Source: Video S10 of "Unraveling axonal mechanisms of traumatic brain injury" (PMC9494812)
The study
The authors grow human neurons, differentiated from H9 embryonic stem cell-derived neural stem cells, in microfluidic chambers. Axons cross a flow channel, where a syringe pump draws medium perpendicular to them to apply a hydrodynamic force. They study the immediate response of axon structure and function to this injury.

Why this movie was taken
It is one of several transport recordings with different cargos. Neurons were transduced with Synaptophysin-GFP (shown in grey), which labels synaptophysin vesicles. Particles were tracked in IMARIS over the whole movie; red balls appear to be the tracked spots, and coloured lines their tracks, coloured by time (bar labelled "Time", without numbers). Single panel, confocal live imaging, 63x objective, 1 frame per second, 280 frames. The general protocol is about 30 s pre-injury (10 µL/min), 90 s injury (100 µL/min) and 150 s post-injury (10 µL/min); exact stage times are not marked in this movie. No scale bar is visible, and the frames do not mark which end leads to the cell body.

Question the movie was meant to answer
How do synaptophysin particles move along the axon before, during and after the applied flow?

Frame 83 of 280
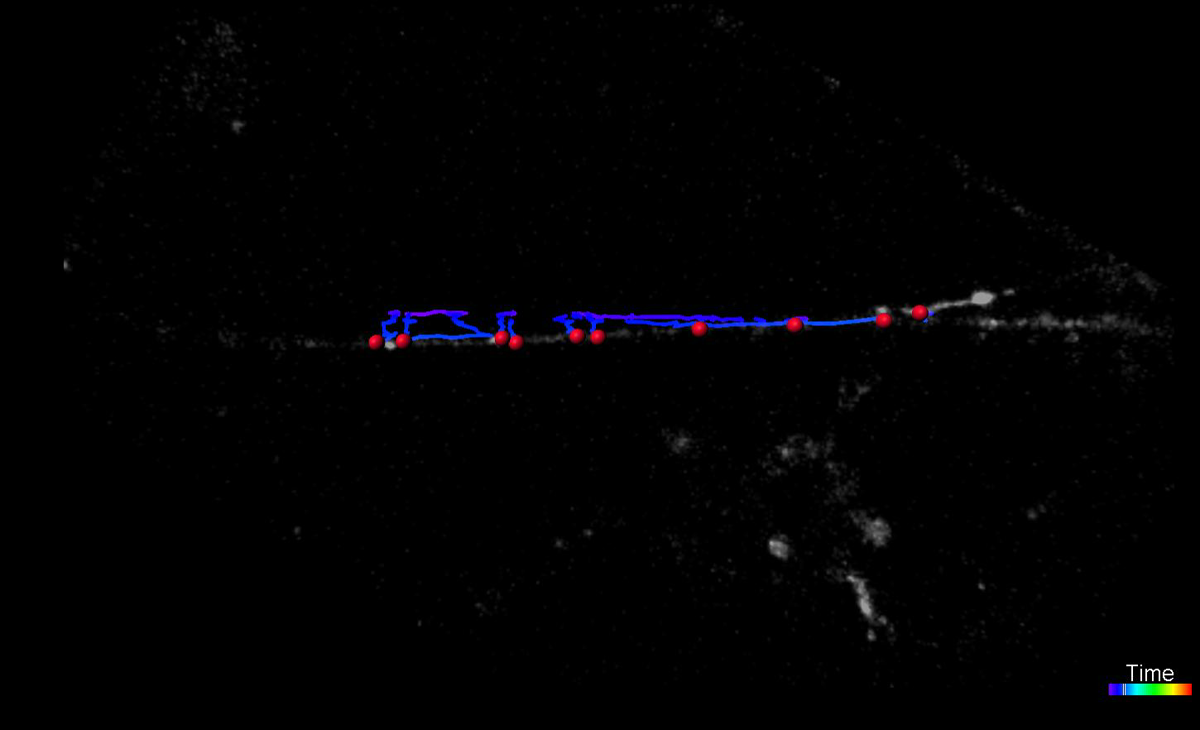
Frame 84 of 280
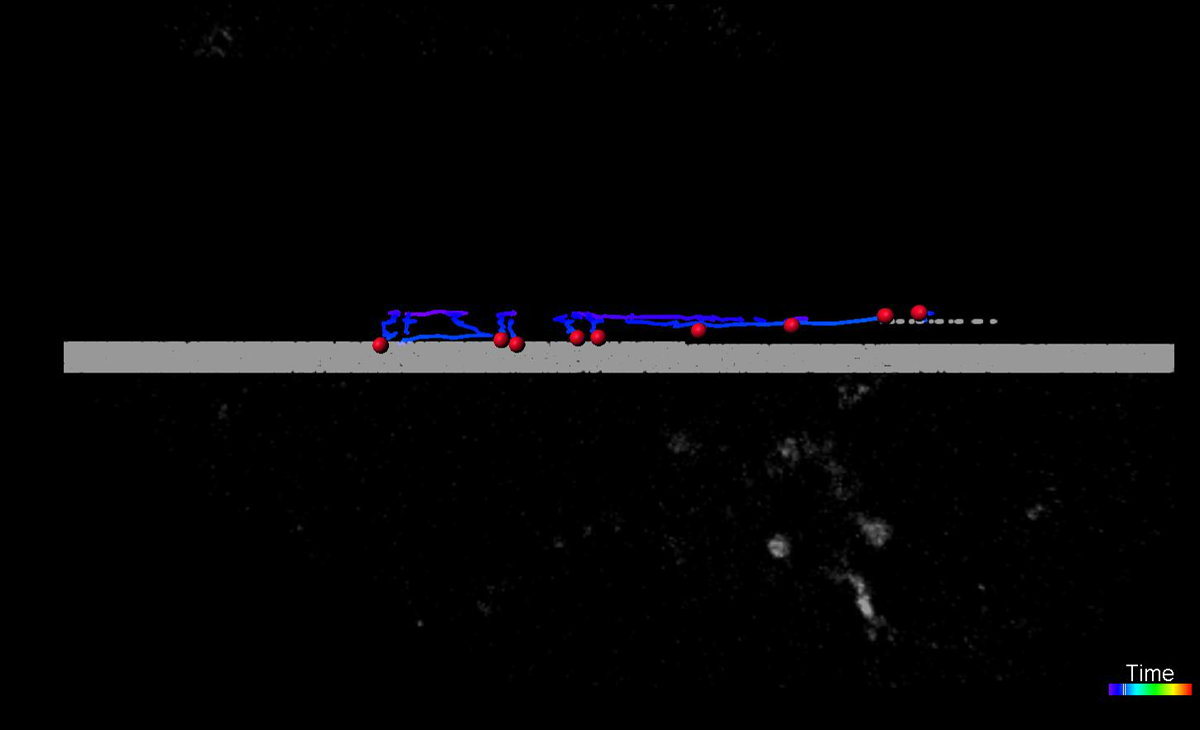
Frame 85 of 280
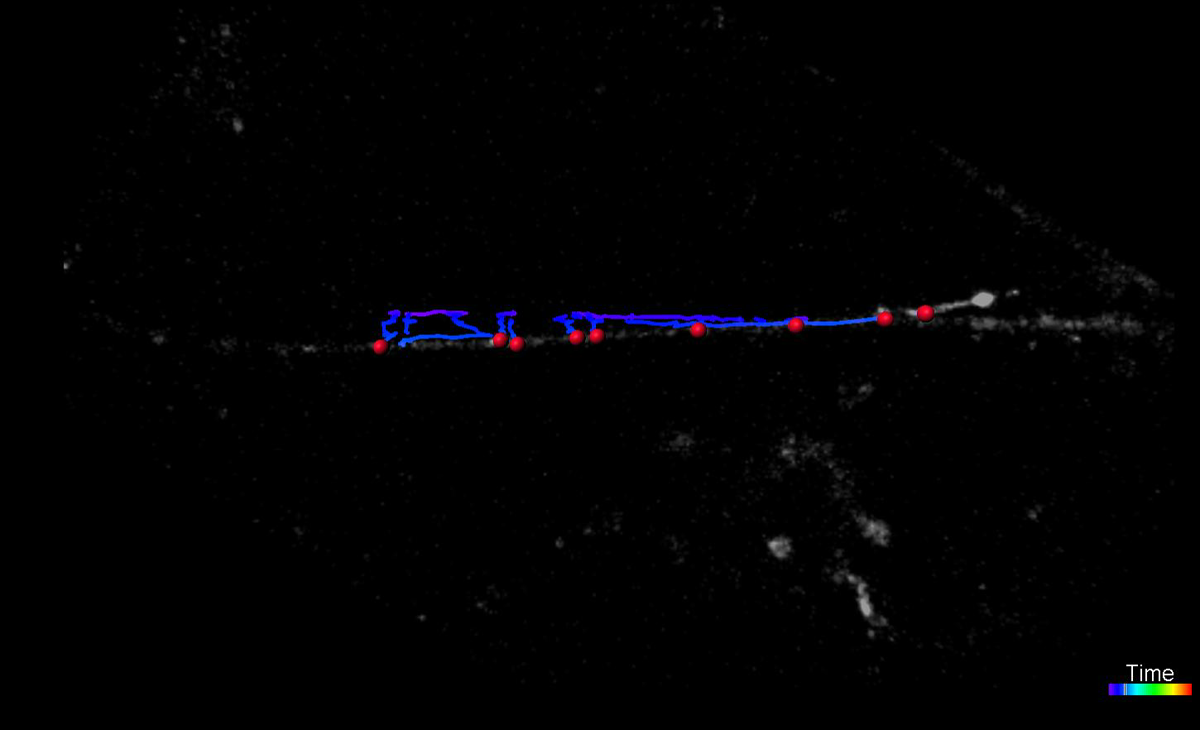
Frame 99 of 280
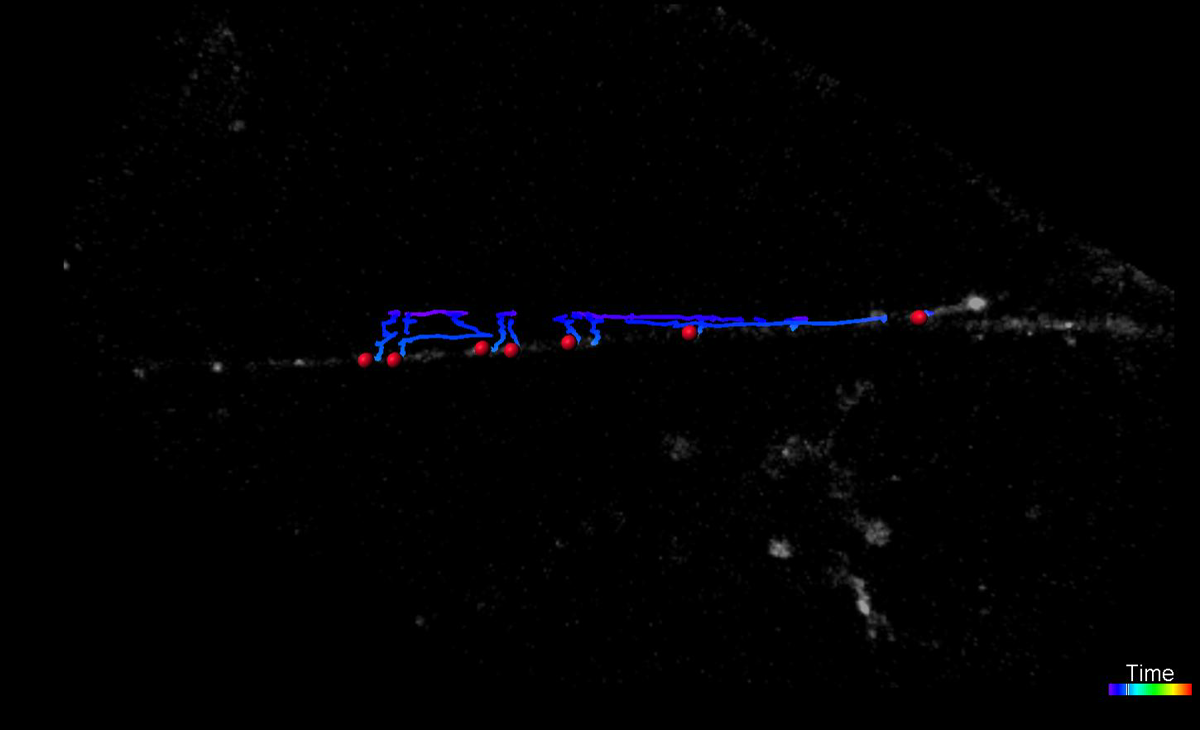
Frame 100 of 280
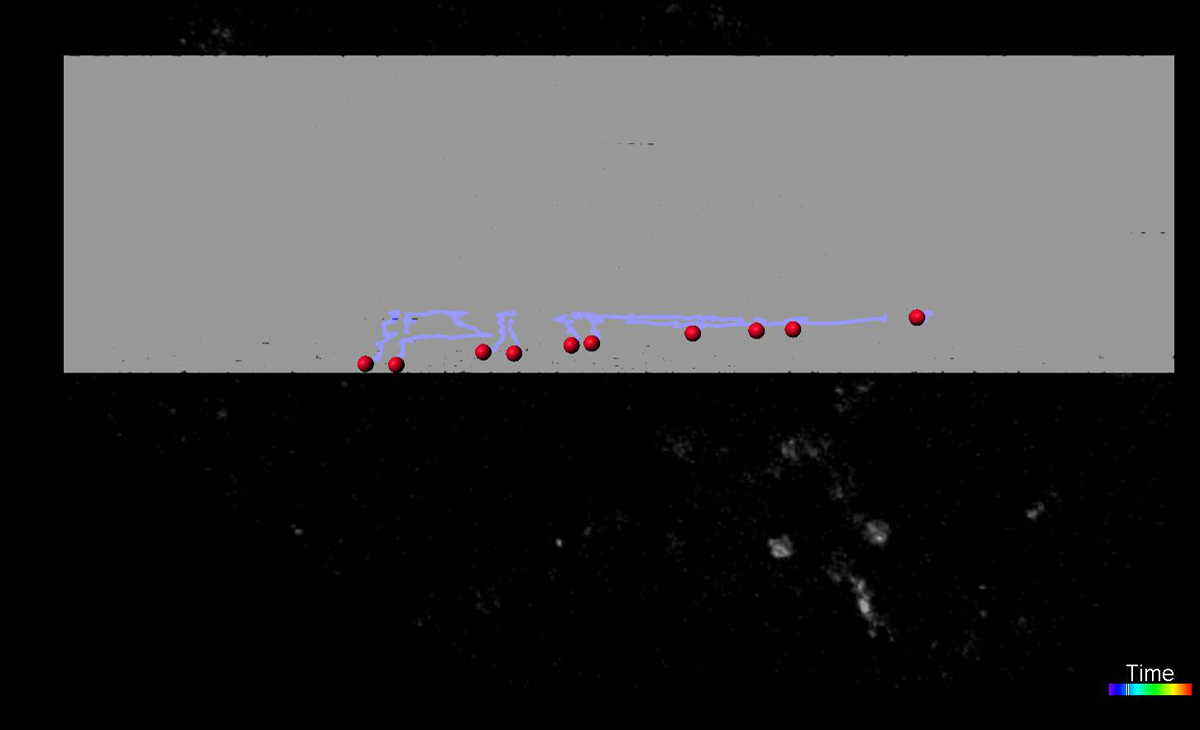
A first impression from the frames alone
Bright synaptophysin puncta without tracking spots appear at changing places, so fast runs may have been missed. Seen: bright puncta with no tracking ball show at different shaft positions in sampled frames. They lie between the outer pair at 83, between far-side carriers at 152, beside the former cluster at 176, next to the outer carriers at 192 and among the midway carriers at 208. Inference: these may be separate parked cargos flickering in focus, but some could be moving carriers the tracking never linked. If so, 'no fast run after 85 s' describes the tracked set and not the axon. The sampled frames cannot link the puncta, so no speed is claimed.

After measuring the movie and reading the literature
One moving cargo apparently missed by the tracker
Of five bright spots on a bending axon that carry no tracking mark, one moves about 2 micrometres along the axon in 5 seconds, while the others flash once or stay at, or close to, one place.

The question is whether bright synaptophysin spots without a tracking ball hide transport that the software did not link after the axon began to sag.

First, what is missing or came out against. The general search for fast lines found no excess over shuffled frames. The search limited to bright spots was chosen after I had seen the streak described below. Overlay-free frames, a second synaptophysin movie and a marker for debris are not available.

The spots are real: 5 of 5 cited frames show one. I traced and straightened the axon in each frame, removed axial slip measured from the balls, and built a kymograph from the grey signal. The spots at 192 and 208 stay in place for 5 and 9 frames. The one at 176 stays close to one place, with a small rightward drift that I attribute to residual slip. The one at 83 lasts a single frame and cannot be tested. After frame 84, 17 of 21 linked bright spots move less than 1 px/frame, 3 drift at 1-2 px/frame, and 1 moves at 4.6 px/frame.

That one is the frame-152 spot. It moves right by 22 px over frames 148-153, on the axon centreline, while the shaft slips left and the ball beside it stays put. This is seen. That it then passes behind two balls and stops near s=-305 (about 75 px in 10 s) is my reading of rims and isolated flashes at 154-164, untested. The seen part is about 0.38 µm/s and the whole about 0.6 µm/s, on an inferred scale. Rightward is anterograde in Fig. 7E. A motor-driven vesicle is the likely cause, but debris was shed nearby at the time, and shuffled frames yield such a line in 5.4% of trials.

The word 'fast' needs care. Tracked runs before frame 85 reached 5.5-10 px/frame; the seen part is slower, and similar to a tracked leftward segment of 4.2 px/frame at 143-150. The tracker may also have caught fragments, since neighbouring balls jump rightward as the spot passes.

So the reader's refutation, only vertical lines after 85 s, is not met, but by one event in one axon. Many missed bright runs are not supported; dim ones are untested, because injected dim runs were recovered in only 14-33%. The paper does not discuss tracking completeness in the parts read, and its Fig. 7E tracks do not include this run. Carriers moving like this are well known, and incomplete tracking is an ordinary limitation.

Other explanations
1. Parked cargo flickering only. For: 17 of 21 long links are below 1 px/frame, 192 and 208 are fixed. Against: the 148-153 line moves relative to the neighbouring ball. Two parked spots alternating could mimic part of it (two spots are visible at 152). 10-15%.
2. Local slip or centreline error. For: shaft slip is large here (u -16.5 to -22.9 px at 148-153), and other residual slip scored up to 9.6 at 2-2.5 px/frame. Against: direction is opposite to slip, nearest ball fixed. 5%.
3. Debris on or over the axon. For: saturated blobs 50-80 px below at 150-159. Against: within 3 px of the centreline for 6 frames. 15-20%; not tested directly.
4. Partly tracked. For: the left ball jumps -396 to -380 at 151-153, and the next ball +7 to +9 px at 155-156. Against: no ball lies on the spot in 148-153. 40%; then it was mis-assigned to parked cargo rather than unseen.
5. Many missed runs. Only one found; dim runs mostly would not be recovered, so not excluded and not supported.

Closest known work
PMC9494812 (opened, source) is nearest: same axon and cargo, transport continuing through injury from tracked spots. Left as new: one particular rightward run without its own ball.
PMC7478246 (opened at passages): moving synaptic-vesicle-protein carriers by kymograph in uninjured axons. Same kind of cargo, no injury.
PMC10450981 (opened at passages): simulated kinesin movement on an injured axon; no imaged synaptophysin in those passages.
PMC6692109 and PMC5167257 (abstracts only, not opened): kymograph tracking is hard at low signal or largely manual; a general limitation.
Four searches found no report of this event.

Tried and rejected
- Slanted-line filter: post-85 top hits 9.62 (frame 132) and 9.18 (frame 178, the cited 176 punctum), both at 2-2.5 px/frame, the slow edge; shuffle maxima 6.4-8.6. Treated as residual slip, which is an inference; the streak itself was not a separate top hit.
- Balls-as-puncta control for that filter: runs at +4, +7 and -5 px/frame were recovered, but the 6-10 px/frame parts of others were not listed, so the control passed only in part.
- All-puncta linker: within its null before and after.
- The bright-only restriction was chosen after seeing the streak.
- The bright linker's 14 px gate does not bridge the 153-157 gap (33 px); the continuation rests on reading frames by eye.
- Crops in checks missed the axon at the streak; repeated in checks.
- Frame 83 as part of a run: one frame only, untestable.
- Corrupt frames 84, 100, 132, 143, 145, 182 excluded.

